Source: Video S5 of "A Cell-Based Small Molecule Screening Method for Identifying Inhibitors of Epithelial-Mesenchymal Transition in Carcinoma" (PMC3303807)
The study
The authors test targeted small-molecule compounds on NBT-II cells (Nara Bladder Tumor No. 2, a rat bladder carcinoma line) exposed to growth factors used as stimuli for epithelial-mesenchymal transition (EMT): EGF, HGF or IGF-1.

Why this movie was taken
It is a follow-up to a plate-based screen, looking directly at individual colonies with one compound, the MEK inhibitor PD0325901. Cells were plated sparsely, grown for 72 h into colonies, kept overnight in medium with compound where used, then given growth factor just before filming. Six panels: top row (labelled Control) growth factor only, A EGF, B HGF, C IGF-1; bottom row PD0325901 plus A's, B's and C's factor respectively (D EGF, E HGF, F IGF-1). Greyscale transmitted light, apparently phase contrast; no fluorescent marker is shown. One image every 5 min for about 19 h; each panel has a printed clock. Doses for this movie and the scale are not stated.

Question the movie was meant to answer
How do the colonies and their cells behave over time under each growth factor, with and without PD0325901, and does any difference depend on the growth factor?

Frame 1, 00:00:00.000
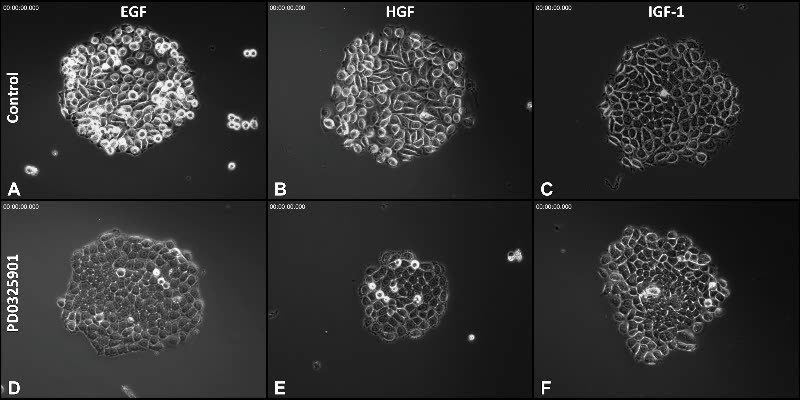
NBT-II carcinoma cells grow as epithelial islands, their neighbours held together by cadherin-based junctions and desmosomes. In earlier work on this line, EGF, HGF or IGF-1 acting through their receptor tyrosine kinases (EGFR, MET, IGF1R) made cells dismantle these contacts, spread and migrate away singly. Ras-RAF-MEK-ERK signalling is one route from receptor to that programme, and PD0325901 blocks it at MEK, so the experiment asks whether each factor needs MEK to scatter a colony.

At time zero all six colonies are still cohesive islands with defined borders, and no cells are streaming outward. They do not start alike, though. The EGF and HGF controls hold many rounded or spindle-shaped, strongly phase-bright cells with visible gaps, so their contacts already look loose. The IGF-1 control is tighter and flatter. The PD0325901 plus EGF colony is a flat cobblestone sheet with closely apposed cells, which may reflect overnight MEK inhibition lowering basal ERK activity, or simply colony-to-colony variation. The PD0325901 plus HGF colony is clearly smaller, perhaps from slower growth or fewer founding cells. Very bright round cells could be dividing, dying or poorly attached; shape alone cannot say. Each colony is therefore best judged against its own start.

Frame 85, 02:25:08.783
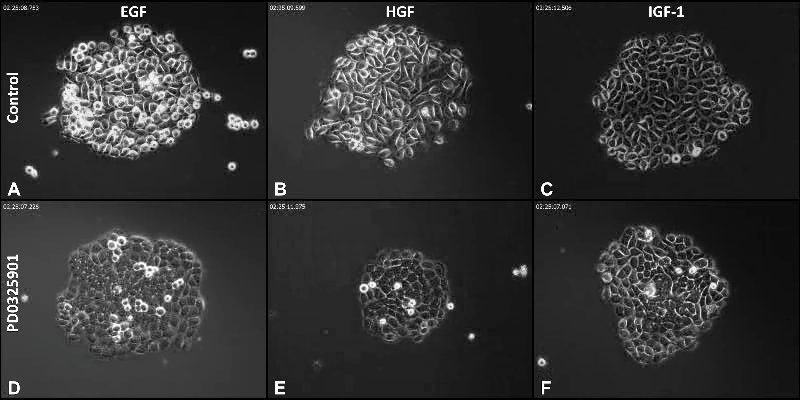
Within two and a half hours the factor-only colonies become mobile, while the colonies given PD0325901 largely keep their starting outlines. Under EGF, cells trade places inside the colony and a few push past the margin on opposite sides, still close to it. Under HGF, spindle-shaped cells shift and one edge draws out into a corner. The IGF-1 colony, tight at the start, spreads modestly and bulges on one side as its cells become more distinctly outlined, so its contacts are probably loosening too. None has scattered. Early actin and adhesion remodelling downstream of the receptors probably precedes any full EMT gene programme; in heregulin-treated MCF7 cells, junctional actin is lost first and MEK is needed for that step (PMC3538754).

With PD0325901, neighbours stay packed under all three factors. The EGF and IGF-1 controls have gained about 13-15% in area against 3-6% with inhibitor, consistent with early spreading needing MEK. The HGF control has gained no more than its inhibited counterpart (about 6% and 9%), so there the early difference lies in cell contacts and shape rather than spread. Bright round cells nevertheless multiply in the EGF-plus-inhibitor colony, often as pairs; some are probably dividing cells already committed before the block, though loosening or dying cells remain possible. Most isolated round cells beside the EGF control stay put, so they are probably poorly attached or dead rather than emigrants.

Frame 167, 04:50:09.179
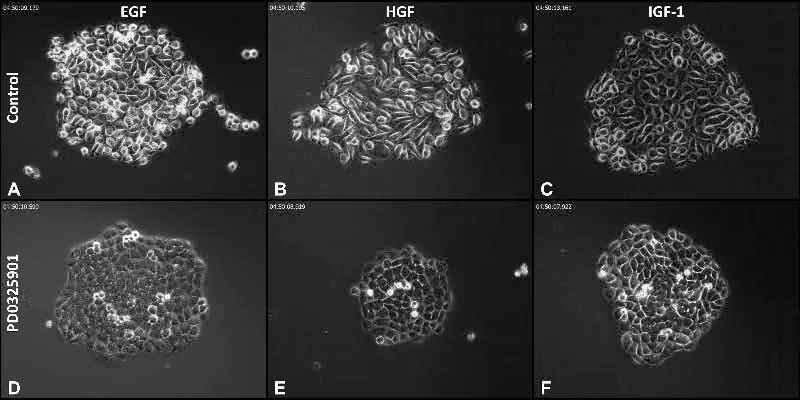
By nearly five hours the factor-only colonies are loosening further, each differently, but none has dispersed. EGF-treated cells advance and retreat: the earlier protrusion on one flank is reabsorbed and stragglers there do not remain separate, while on the opposite flank cells file out into a chain reaching the stationary round cluster. Such chains suggest motility has risen while some adhesion persists. HGF makes the cells more elongated with wider gaps, and the drawn-out corner becomes a loose group extending away from the main mass. IGF-1-treated cells also elongate and the margin spreads modestly, so junctional loosening there now looks more likely.

PD0325901 colonies keep closely apposed polygonal cells, but they are not static: with EGF and with HGF the continuous sheet has enlarged by about 15% since the start, close to the HGF control's 19%, whereas the IGF-1 sheet has gained only about 5%. Gain in area alone therefore does not mark scattering; loss of contact does. Their bright round cells keep appearing and disappearing at new sites, with pairs among them, which fits mitotic rounding and reflattening better than accumulating death. Because the compound was present overnight, my suggestion that these cells committed before the block now looks weaker; division probably continues despite it.

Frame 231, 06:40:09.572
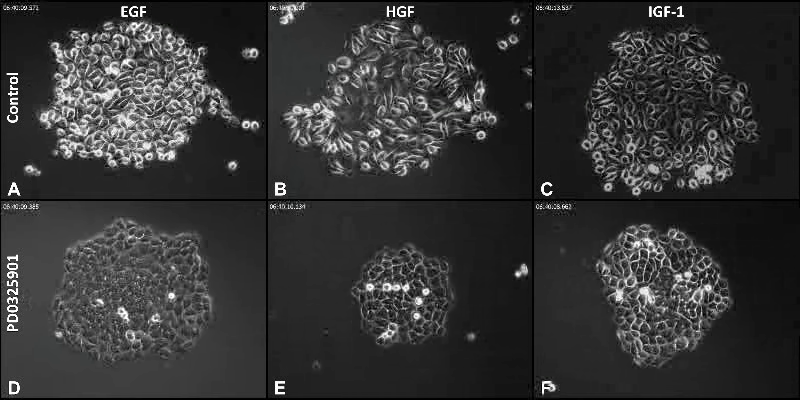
HGF now separates cells most clearly: spindle cells pull apart to open sparse areas inside the colony, and the opposite flank also sends out a group. Loose cells drift into this field from outside, probably emigrants from neighbouring colonies. IGF-1-treated cells loosen too, pushing out the margin opposite the apex while the centre thins. EGF-treated cells still move without dispersing: their chain shortens and thickens beside the colony, while a small protrusion re-forms on the other flank. Two members of the round cluster apparently elongate into that chain, so not all of those cells were dead.

PD0325901 still preserves cohesive sheets. With EGF, round cells at the margin disappear into the sheet, as expected if they reflatten after mitosis. With HGF, however, several stay round in place for nearly two hours, so my division reading is weaker there; mitotic delay or extruded, dying cells are alternatives. With IGF-1, neighbours stretch radially around bright foci, possibly during extrusion.

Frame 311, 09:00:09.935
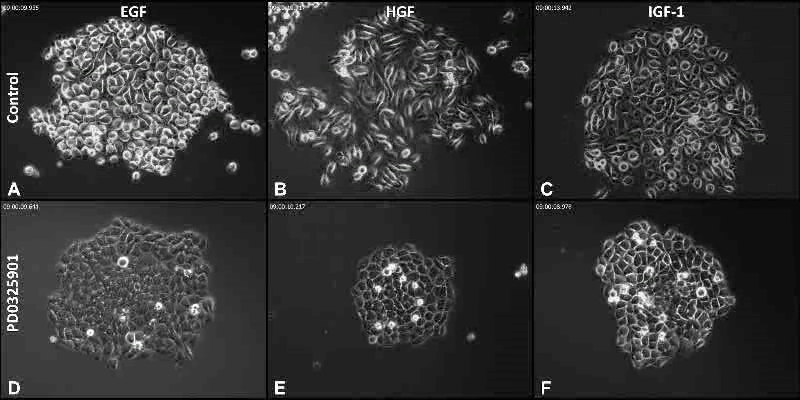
HGF-treated cells are now breaking up the colony's shape as well as its contacts. Spindle cells first line up radially around the sparse interior, which is widest near 07:25, then move back in and largely fill it by about 08:35, while the margin splits into lobes separated by clefts. So the opening I described was a transient of cell traffic, not steady thinning. Lined-up neighbours suggest residual coordination, probably through weak contacts or shared guidance. More outside cells approach one edge.

IGF-1-treated cells spread more evenly: the spindle and oval cells space out, rounding the outline, and their traffic carries two bright marginal clumps inward. One clump fades by about 08:05, while the other reaches mid-colony by 09:00; they are probably piled-up or dying cells carried by motile neighbours. EGF-treated cells still shuffle within a crowded mass, pushing out one flank and losing and re-forming their chain, so motility outpaces separation.

PD0325901 colonies stay cohesive. With HGF, the row of persistent round cells breaks up and others appear elsewhere, so not all were arrested; their fates remain unclear. With IGF-1, the radial stretching relaxes towards polygonal packing, whether or not extrusion caused it.

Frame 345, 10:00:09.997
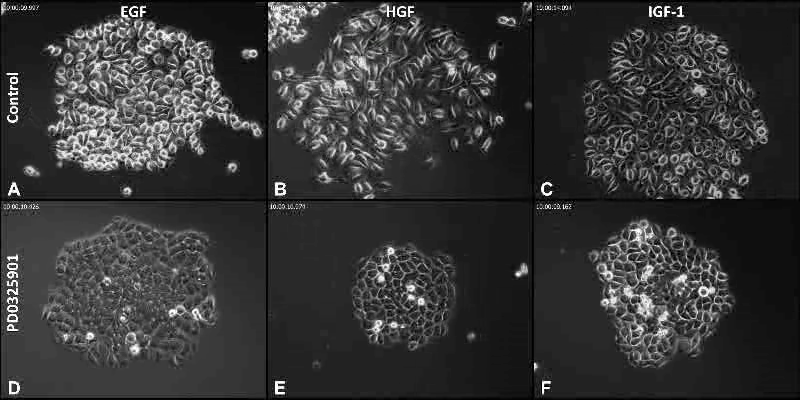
HGF-treated cells are remixing as much as separating. The lobes I described as breaking up the colony now rejoin along one flank as spindle cells fill the cleft, while a gap opens at the opposite lower margin. That split was therefore temporary, probably because motile cells with weak contacts keep meeting and re-associating.

EGF produces a clear single emigrant: a cell near the lower margin moves steadily away, alternating between round and elongated, which suggests cycles of extension and contraction. Meanwhile the flank protrusion folds back in, the chain persists and a second short file forms beside it, so contact loss remains the exception. IGF-1-treated cells shift as a group, indenting one shoulder and broadening the base out of view.

PD0325901 colonies remain cohesive. With EGF, a large round cell elongates, dims and merges into the sheet within the hour; with HGF, a marginal cell rounds only briefly. Both fit mitosis, though daughter cells are not resolved.

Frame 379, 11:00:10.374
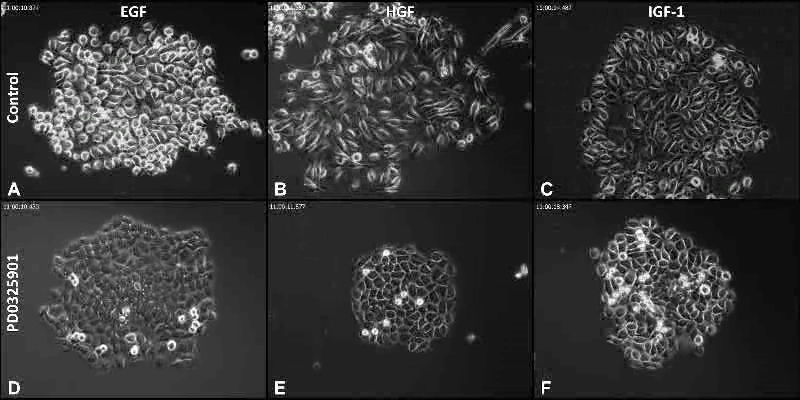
EGF has raised motility without securing escape: the lone cell I called a clear emigrant turns back and rejoins the colony by about 10:30, so that departure was only an excursion. The second short file also disappears into the margin, while new round cells push out on the opposite flank and several edge cells stand further apart. Adhesion has probably weakened enough for cells to slip past one another, yet remade contacts can still recapture them.

HGF-treated cells stay spindle-shaped, aligning side by side in the outer lobe, while very elongated cells arrive from outside. With IGF-1, the indented shoulder fills, a sparse patch opens inside one flank, and a bright clump shifts outward, probably carried by moving neighbours.

PD0325901 colonies keep their borders. With EGF, one marginal cell rounds up and becomes a tight pair by about 10:40, the clearest evidence yet that division continues while scattering is blocked.

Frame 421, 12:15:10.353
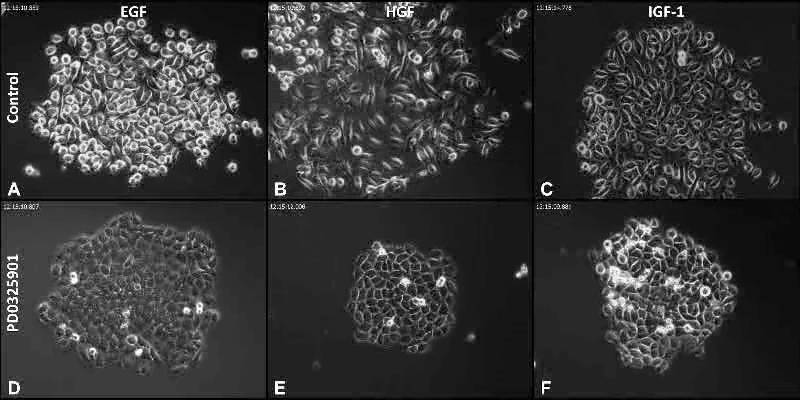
IGF-1-treated cells now begin to leave their colony. After spindle cells line up radially around the sparse interior (about 11:25) and refill it, several cells end up beyond one flank, at least one clearly separate by 12:15. After the EGF cell's return, I would not yet call this permanent escape. The bright clump I saw shift outward has moved back inward, so it follows local traffic.

HGF-treated cells close the gap between the lower lobes by about 11:50, forming a more continuous rim around a looser interior. On the opposite side, a large group of rounder cells from outside meets and merges with the colony's edge by about 11:40, so residents and incomers can no longer be told apart there. The elongated outside group breaks into fewer, shorter cells. Under EGF, crowding eases and more elongated cells show between gaps, while a small pair protrudes below, probably because contacts have weakened further.

PD0325901 colonies hold together under all three factors. With EGF, fewer bright cells remain; with HGF, the lower-margin ones disappear, while a right-margin cell rounds up near 11:50 and becomes a bright, elongated body or pair, probably dividing. With IGF-1, bright clumps persist and merge on one side; their fate is unclear.

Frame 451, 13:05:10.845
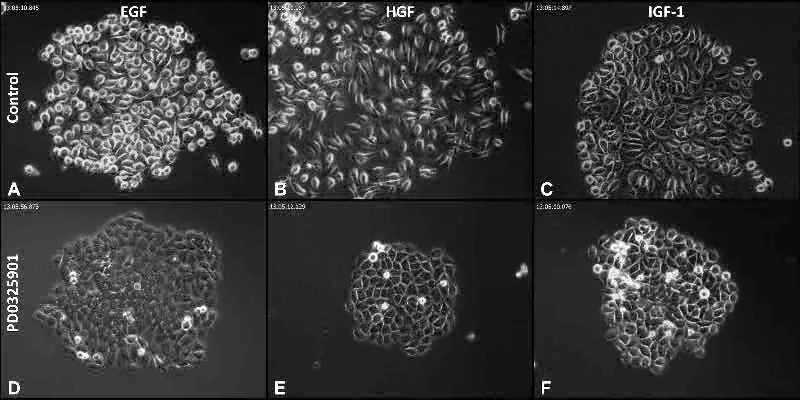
IGF-1-treated cells are now leaving more convincingly: the lone cell beyond the flank wanders outward and partly back yet stays separate for the whole interval, and several others gather below it as a loose file, probably linked by residual contacts. The bright clump near the apex shrinks to a single cell.

Under EGF, open gaps appear in the upper colony while cells stay crowded below, so loosening is uneven. One cell detaches from the lower flank by 12:30 and is still free at 13:05, though the earlier return argues against calling this escape. The small pair below is absorbed into a broader protrusion. HGF-treated spindle cells even out their spacing across the looser interior, as expected of motile cells with weak contacts.

PD0325901 colonies stay cohesive while cells divide. With EGF, two neighbours round up in turn, at about 12:20 and 12:25; each then splits into two smaller bodies, by about 12:40 and 12:50, and all four dim into the sheet by 13:05. Daughters are resolved here, and the 20-25 minutes from rounding to splitting is a normal pace for mitosis. With HGF, the right-margin body shrinks to one compact spot, so my division reading there is weaker; death is equally possible.

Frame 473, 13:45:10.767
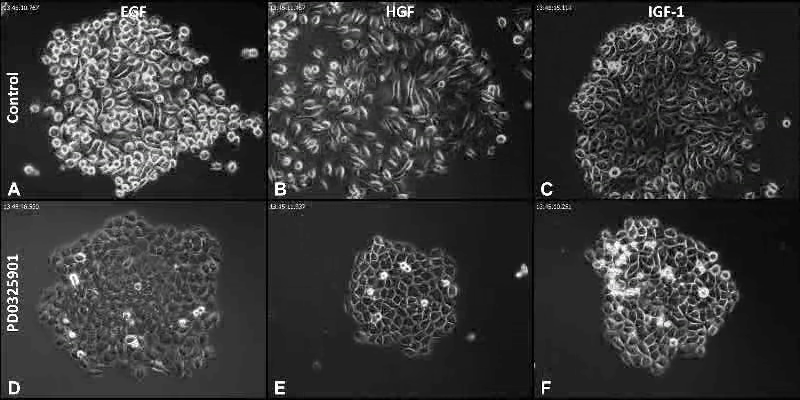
EGF-treated cells are now moving as aligned groups. The crowded lower colony opens as cells lengthen, and several line up side by side along a pointed lower protrusion, probably steering by neighbours they still touch. On the flank, cells funnel into a thick tongue that joins the long-lived chain. The cell free since 12:30 rounds up and re-extends without travelling far, so it has separated without escaping.

HGF-treated spindles lengthen and align mid-colony while looser space persists beside them, again showing local coordination without tight cohesion. IGF-1-treated cells thin the interior again; their lone cell drifts down toward the lower margin, and a flank cell probably takes its outer position. The file below it breaks up.

PD0325901 colonies keep their borders. With HGF, the bright cluster at the upper margin fades into the sheet, while a nearby cell rounds up by about 13:25 and becomes a tight pair by 13:45. That strengthens the case for division despite MEK inhibition, although the right-margin body remains unresolved.

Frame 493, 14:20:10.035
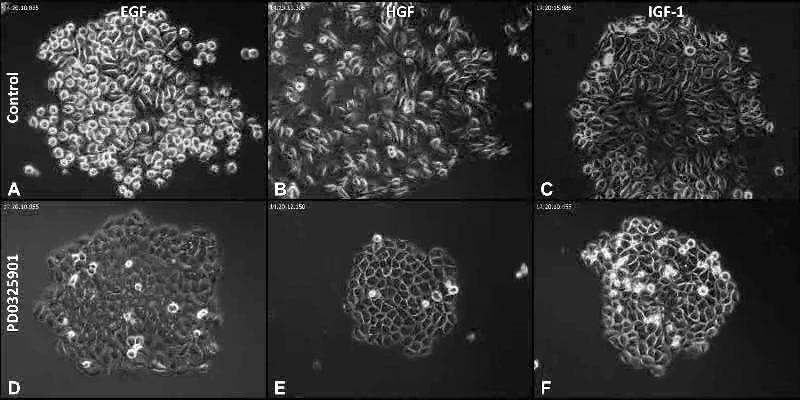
EGF-treated cells now turn aligned movement into partial separation. The side-by-side file along the lower protrusion breaks up as its cells shorten and round, while a small group pulls clear of the upper flank between about 14:00 and 14:20. The chain's outer cells remain as a gap opens between them and the tongue. Loss of contact therefore releases groups as well as single cells, but none has travelled far.

HGF-treated cells lose much of their mid-colony alignment, and spindles fan out along the far margin, probably re-sorting through weak contacts. The lone IGF-1 cell leaves view and one reappears lower down, so its identity is uncertain.

With PD0325901, sheets stay cohesive but not rigid: the IGF-1 colony pushes a small lobe of bright cells from one flank, so MEK inhibition may not abolish rearrangement. With HGF, the tight pair reflattens by 14:00, supporting division; the right-margin spot instead gains bright neighbours and stays unresolved. With EGF, another round cell becomes a pair near 14:10.

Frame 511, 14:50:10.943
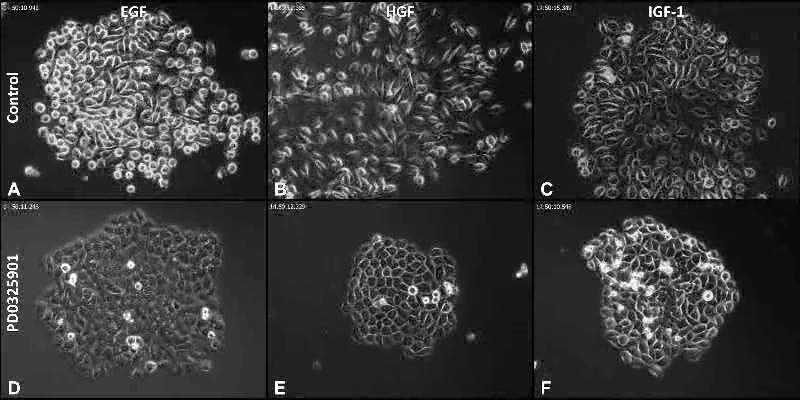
EGF-treated cells are re-forming contacts as readily as they lose them. The group that pulled clear of the upper flank is drawn back by about 14:35 and fills the notch beside it, so that separation was another excursion. Meanwhile round cells line up below the tongue and reach the cell near the free position followed since 12:30; residual adhesion or a shared path probably holds such files together. Mid-colony cells lengthen into curved, aligned rows.

HGF-treated spindles open a sparse corridor on one side while others fan out from a denser centre, again showing coordinated traffic through weak contacts. IGF-1-treated cells align radially around the thin interior by about 14:35; the outlying cell near the lower margin remains separate.

PD0325901 sheets remain cohesive while dividing. With EGF, a round cell looks paired near 14:30, then flattens away, fitting division. With HGF, a cell inside the right margin rounds up by about 14:23 and splits into a pair by about 14:43, again a normal mitotic pace. A larger interior cell rounds up by 14:35 and stays round; mitosis is plausible but unproven. The small IGF-1 lobe persists without releasing cells, so any rearrangement remains cohesive.

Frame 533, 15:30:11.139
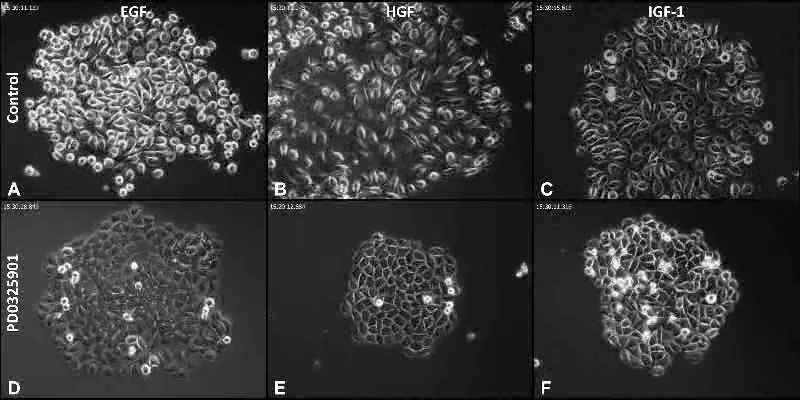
EGF now lets a small group pull free of the colony's lower edge. As the pointed protrusion pulls back, three or four round cells gather beyond the margin, with a clear gap from about 15:10 to 15:30. Earlier groups were recaptured, so this is separation, not escape. Mid-colony cells line up side by side until about 15:20, then lose that order, while the tongue opens into an arc around a gap and its cells space out. Probably weak contacts transmit alignment briefly before they break.

HGF-treated spindles widen the sparse corridor into a broad open area, while the far margin smooths into a rounded front. IGF-1-treated cells again refill their thin interior; round cells sit just outside the flank, their identities uncertain.

PD0325901 colonies remain cohesive. With HGF, the round interior cell splits into two daughters by about 14:55, and both flatten into the sheet by about 15:15, a complete division under MEK inhibition. The pair formed beside it at 14:43 also flattens, by about 15:05, while another cell near the right margin rounds up and is paired by about 15:20; other bright bodies there persist. With EGF, one corner grows coarser in texture, perhaps local rearrangement or focus. The IGF-1 lobe still releases no cells.

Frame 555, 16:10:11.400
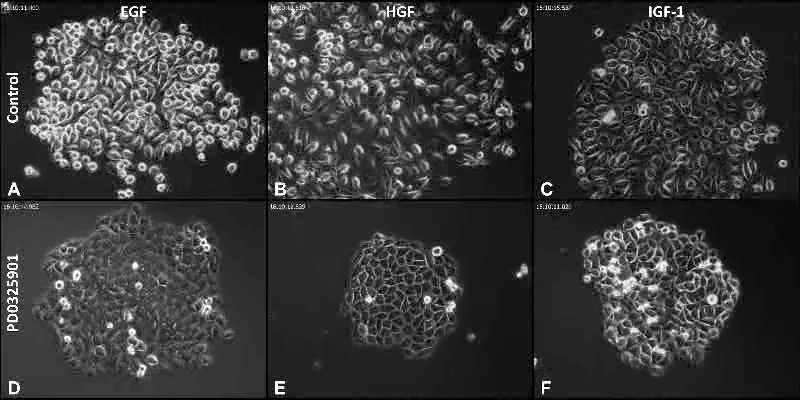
EGF signalling keeps cells cycling between release and recapture. Round cells fill the gap around the group below the colony, so most of its separation was temporary, though a few cells drift sideways from it. The file below the tongue also draws back up, leaving the cell near the free position alone again, probably because residual contacts pull most followers home.

HGF-treated cells refill their broad open area while the rounded front breaks into scattered spindles, blurring the colony's limit with incoming cells. IGF-1-treated cells align around a thin upper interior near 15:50; one cell lies beyond the upper margin by 16:10, and others loosen along the opposite flank.

PD0325901 sheets stay cohesive while dividing. With EGF, a cell in the coarse corner rounds up by 15:45 and is a tight pair by 15:55, strong evidence for mitosis under MEK inhibition. With HGF, a marginal cell newly rounds by 16:10, but the right-margin bodies remain unresolved. The IGF-1 lobe releases no cells.

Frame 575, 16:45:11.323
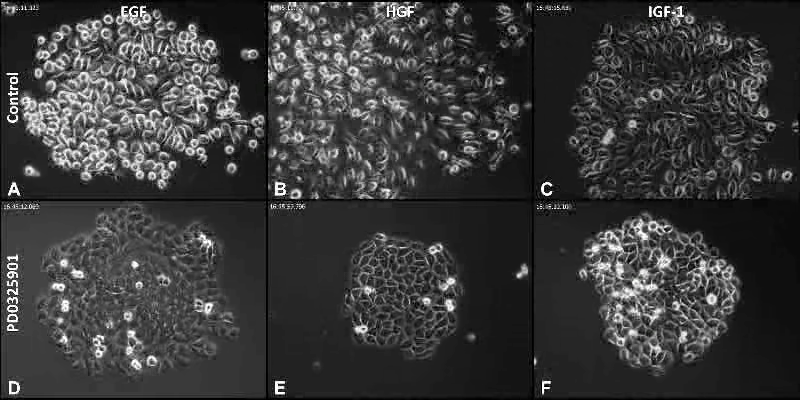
EGF-treated cells recapture the group below the colony: it shortens from about 16:20 and sits against the margin by 16:45, so that separation was temporary too. A second round cell settles beside the one near the free position, while mid-colony cells line up side by side again, probably through brief contacts. HGF-treated spindles draw into two looser lobes around a sparse zone that they point into.

IGF-1-treated cells align around thin areas, now both high and mid-colony. The cell beyond the upper margin is no longer separate by 16:20 and probably rejoined. On the opposite flank, one cell moves out to the edge of view and two others sit apart below it, so separation continues there.

PD0325901 sheets keep dividing without scattering. With HGF, the cell that rounded by 16:10 becomes a pair by 16:40, as does a second, lower marginal cell that rounded by 16:20. With EGF, an interior cell does the same by 16:30, then dims. The right-margin bodies in the HGF colony and the persistent round cell in the IGF-1 colony remain unresolved.

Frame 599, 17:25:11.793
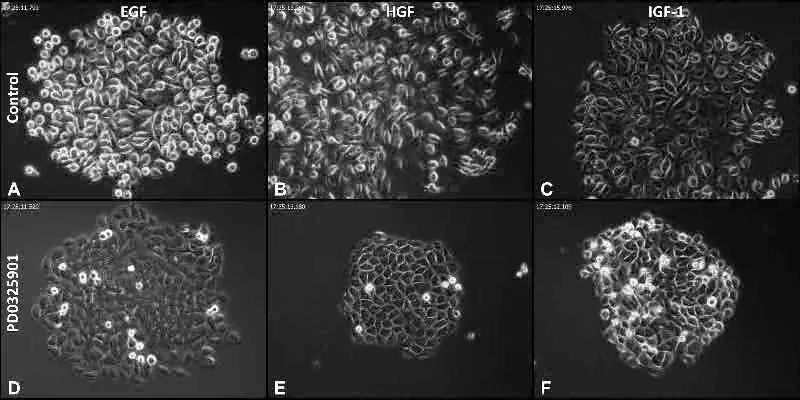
EGF-treated cells consolidate rather than disperse: the tongue and chain broaden into one loose lobe as round cells fill the gaps, and its margin closes on the cell near the free position, whose round companion is no longer distinct. The lower protrusion flattens while two cells emerge farther along that margin, probably another provisional release. HGF-treated spindles refill the sparse zone, but an aligned cluster stands apart at the lower far margin and a short file extends below, so local contacts survive beyond the main mass. IGF-1-treated cells cover the thin areas again while clefts deepen the outline and a flank group bulges outward; one round cell remains separate beyond it.

PD0325901 colonies stay cohesive. With EGF, a top-margin cell rounds up from 16:55 and looks paired by 17:25, while several lower bright cells flatten away. With HGF, the upper marginal pair fades into the sheet by about 17:05, supporting division; the lower pair leaves one compact bright spot, its fate unclear. The IGF-1 lobe releases nothing. Its persistent round cell has now stayed round since about 08:40, far longer than the 20-30 minutes that dividing cells here take to split, so ordinary mitosis is ruled out; mitotic arrest, death or lasting detachment from the sheet remain possible.

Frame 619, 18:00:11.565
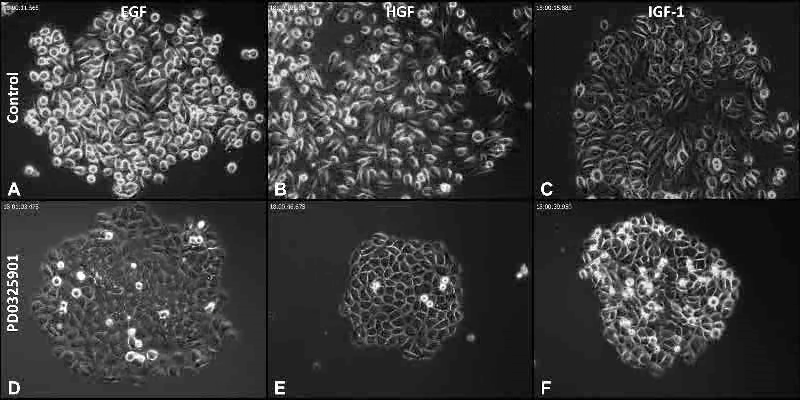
EGF-treated cells again recapture what they release: the two that emerged at the lower margin are drawn into a compact protrusion by about 17:35, which narrows and persists. The cell near the free position stands alone again, so the closure I described last time was brief, probably because contacts there are weak. HGF-treated spindles dissolve the aligned outlying cluster and short file by about 17:50, filling the lower sparse zone while space opens in the upper colony. IGF-1-treated cells align radially around a mid-colony opening that extends toward the flank; the bulging flank group thins into scattered round cells, continuing uneven separation.

PD0325901 preserves cohesive sheets. With EGF, several cells newly round up along one side, and a tight pair shows at the upper corner by about 17:50, probably from division. With HGF, the lower-margin bright spot fades by 17:35, favouring reflattening over death, and a round body at the right edge dims and flattens at about the same time. The remaining right-margin bodies move instead of dividing: two draw together by 18:00, while a third slides across to sit beside a long-rounded interior cell. Both new pairs therefore form by approach, and their mobility suggests rounded cells lying loosely on the sheet. The IGF-1 lobe and persistent round cell remain.

